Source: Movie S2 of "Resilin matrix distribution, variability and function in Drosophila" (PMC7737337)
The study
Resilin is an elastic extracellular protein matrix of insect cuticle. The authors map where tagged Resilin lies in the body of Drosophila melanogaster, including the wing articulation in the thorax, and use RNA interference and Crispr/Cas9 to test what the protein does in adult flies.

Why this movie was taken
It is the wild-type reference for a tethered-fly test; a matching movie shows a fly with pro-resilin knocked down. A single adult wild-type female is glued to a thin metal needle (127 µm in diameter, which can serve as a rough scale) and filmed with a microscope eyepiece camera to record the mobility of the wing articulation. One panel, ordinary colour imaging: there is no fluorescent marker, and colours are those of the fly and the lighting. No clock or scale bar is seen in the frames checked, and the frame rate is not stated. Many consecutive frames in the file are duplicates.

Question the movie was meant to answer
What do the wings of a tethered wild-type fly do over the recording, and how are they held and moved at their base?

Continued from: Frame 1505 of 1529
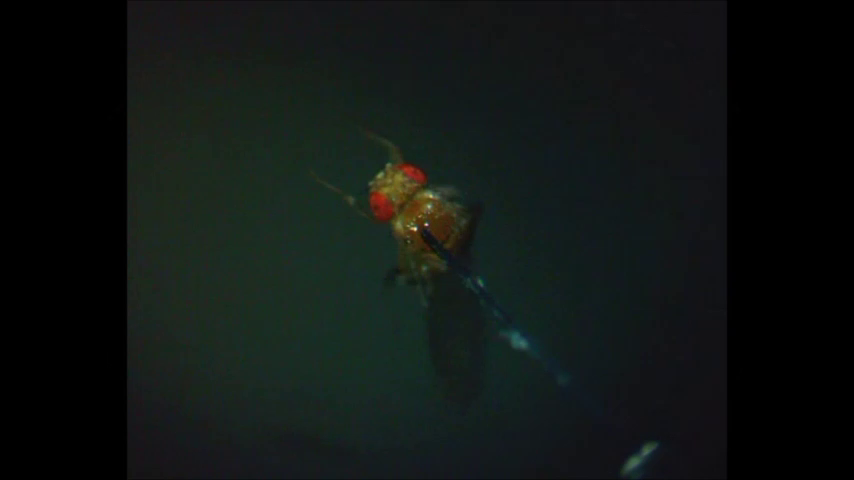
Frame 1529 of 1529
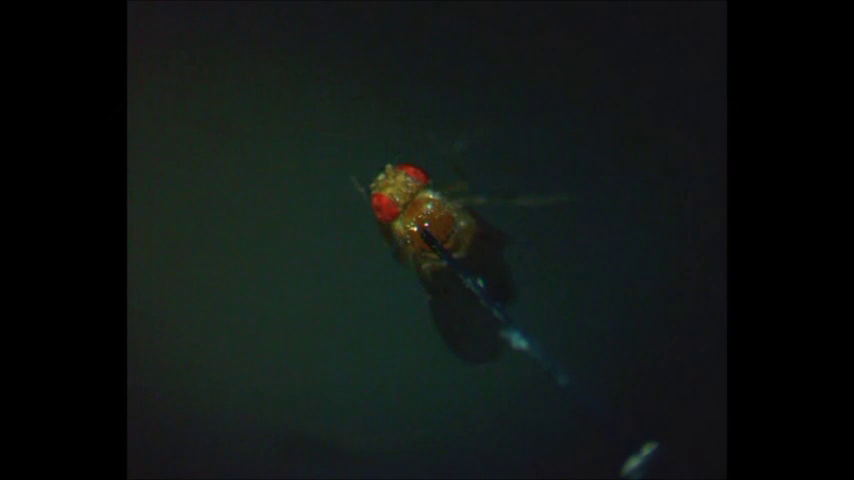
The female ends the recording by bringing both wings into the compact, two-lobed parked posture, with full flight still off. The left wing swings inward beneath the needle in one quick step, then shifts slightly outward again. The right wing follows later: the dark, sharp-cornered shape first lies forward beside the thorax, then swings back until it meets the left. Its rearward movement supports my reading of it as the right wing, and the retained corner fits the crease or damaged margin suggested earlier. Because the wings retract in turn, each hinge's own direct muscles, probably including the third axillary muscles, are the likely drive. The abdomen stays hidden, probably curled down.

The forelegs reach ahead, then the left draws in as two right limbs stretch out sideways, consistent with foothold searching. This intact hinge has thus allowed probable flight, one-sided extension and repeated return to rest, though Resilin's contribution needs the knockdown comparison.

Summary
A fly's wing hinge serves two motor systems. In *Drosophila*, stretch-activated power muscles are known to deform the thorax and beat both wings together, while small direct muscles steer, extend, twist and fold each wing. Elastic cuticle, including Resilin, is thought to store and return energy.

No clock is shown, so times are frame numbers. The tethered female was probably flying from frame 1 to about 256, her wings reduced to streaks and haze. During this flight the two right-wing streaks spread from about 70° to 120° apart, her head turned left by nearly 20°, and from about 220 her thorax was displaced leftward on its mount. By 259 the beat had broken off, the head had snapped back and the wings appeared as spread blades, probably in smaller or slower motion. The right wing was retracted by 271 and the left at about 285, giving a compact, two-lobed parked posture while her legs reached and groomed. She then repeatedly left and regained rest. The wings opened into a V by 765, and the right flicked alone several times before 797. Both closed at about 820. The left flicked repeatedly from 1021, was held out from about 1057 to 1105, and both were parked by 1165. Both reopened by 1325. The left was held out again from about 1405 to 1477, retracted by 1501, and both wings were parked at 1529. Full flight did not visibly resume.

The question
The movie answers this partly. It clearly shows that the wings can be spread, held out singly, rotated and returned to rest (271–285, 820, 1021–1165, 1325, 1405–1529). Flight-like beating is probable up to 256, and its abrupt end together with the head and thorax shifts supports that reading, but the frame rate is unknown and the exposure too slow to resolve strokes, so frequency and amplitude cannot be measured. At rest, the wings return to the same position, drawn back beside or over the abdomen and probably tilted down; the top view leaves their exact posture uncertain. One-sided movements point to direct hinge muscles, but no muscle, sclerite or Resilin is visible, and leg pushes are not excluded. In sampled frames of the matching knockdown movie, the fly still moves single wings, but no sustained streaks and haze appear and her banded abdomen stays exposed between the wings. Loss of pro-resilin is reported to hold the wings down and compromise flight (PMC9539844). One fly in each movie cannot establish Resilin's mechanical role.

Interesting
First, the widening right stroke, the left head turn and the thorax displacement build up together and vanish in one step (105–259). This could be one steering manoeuvre, with the unequal wing force pulling the body on its tether, although a leg bracing against the needle might also move it. I am sure of the timing, moderately sure of the cause. High-speed filming with a force sensor on the needle would test it.

Second, wing opening and abdomen exposure often coincide (765, 1021, 1325), and the bands usually vanish as the wings park (820, 1165, 1501). Abdominal posture and wing posture may share motor control, or the parked wings may simply cover the bands. I am moderately sure of the association, not its cause. Side-view filming, with and without the wings clipped, would separate these.

Third, single wings move repeatedly, the right before 797 and the left at 1021–1105 and 1405–1477, often with a pale hind leg at the wing base. This could be grooming, aborted flight starts or asymmetric hinge mechanics. I am fairly sure of the movement, unsure of its purpose. High-speed filming with direct-muscle calcium imaging or silencing, across many flies, would test this. The parked right wing also shows the same sharp corner each time (461, 909, 1165, 1529), perhaps a basal lobe, a crease or damage; inspecting the detached wing would settle that, which matters for hinge scoring.

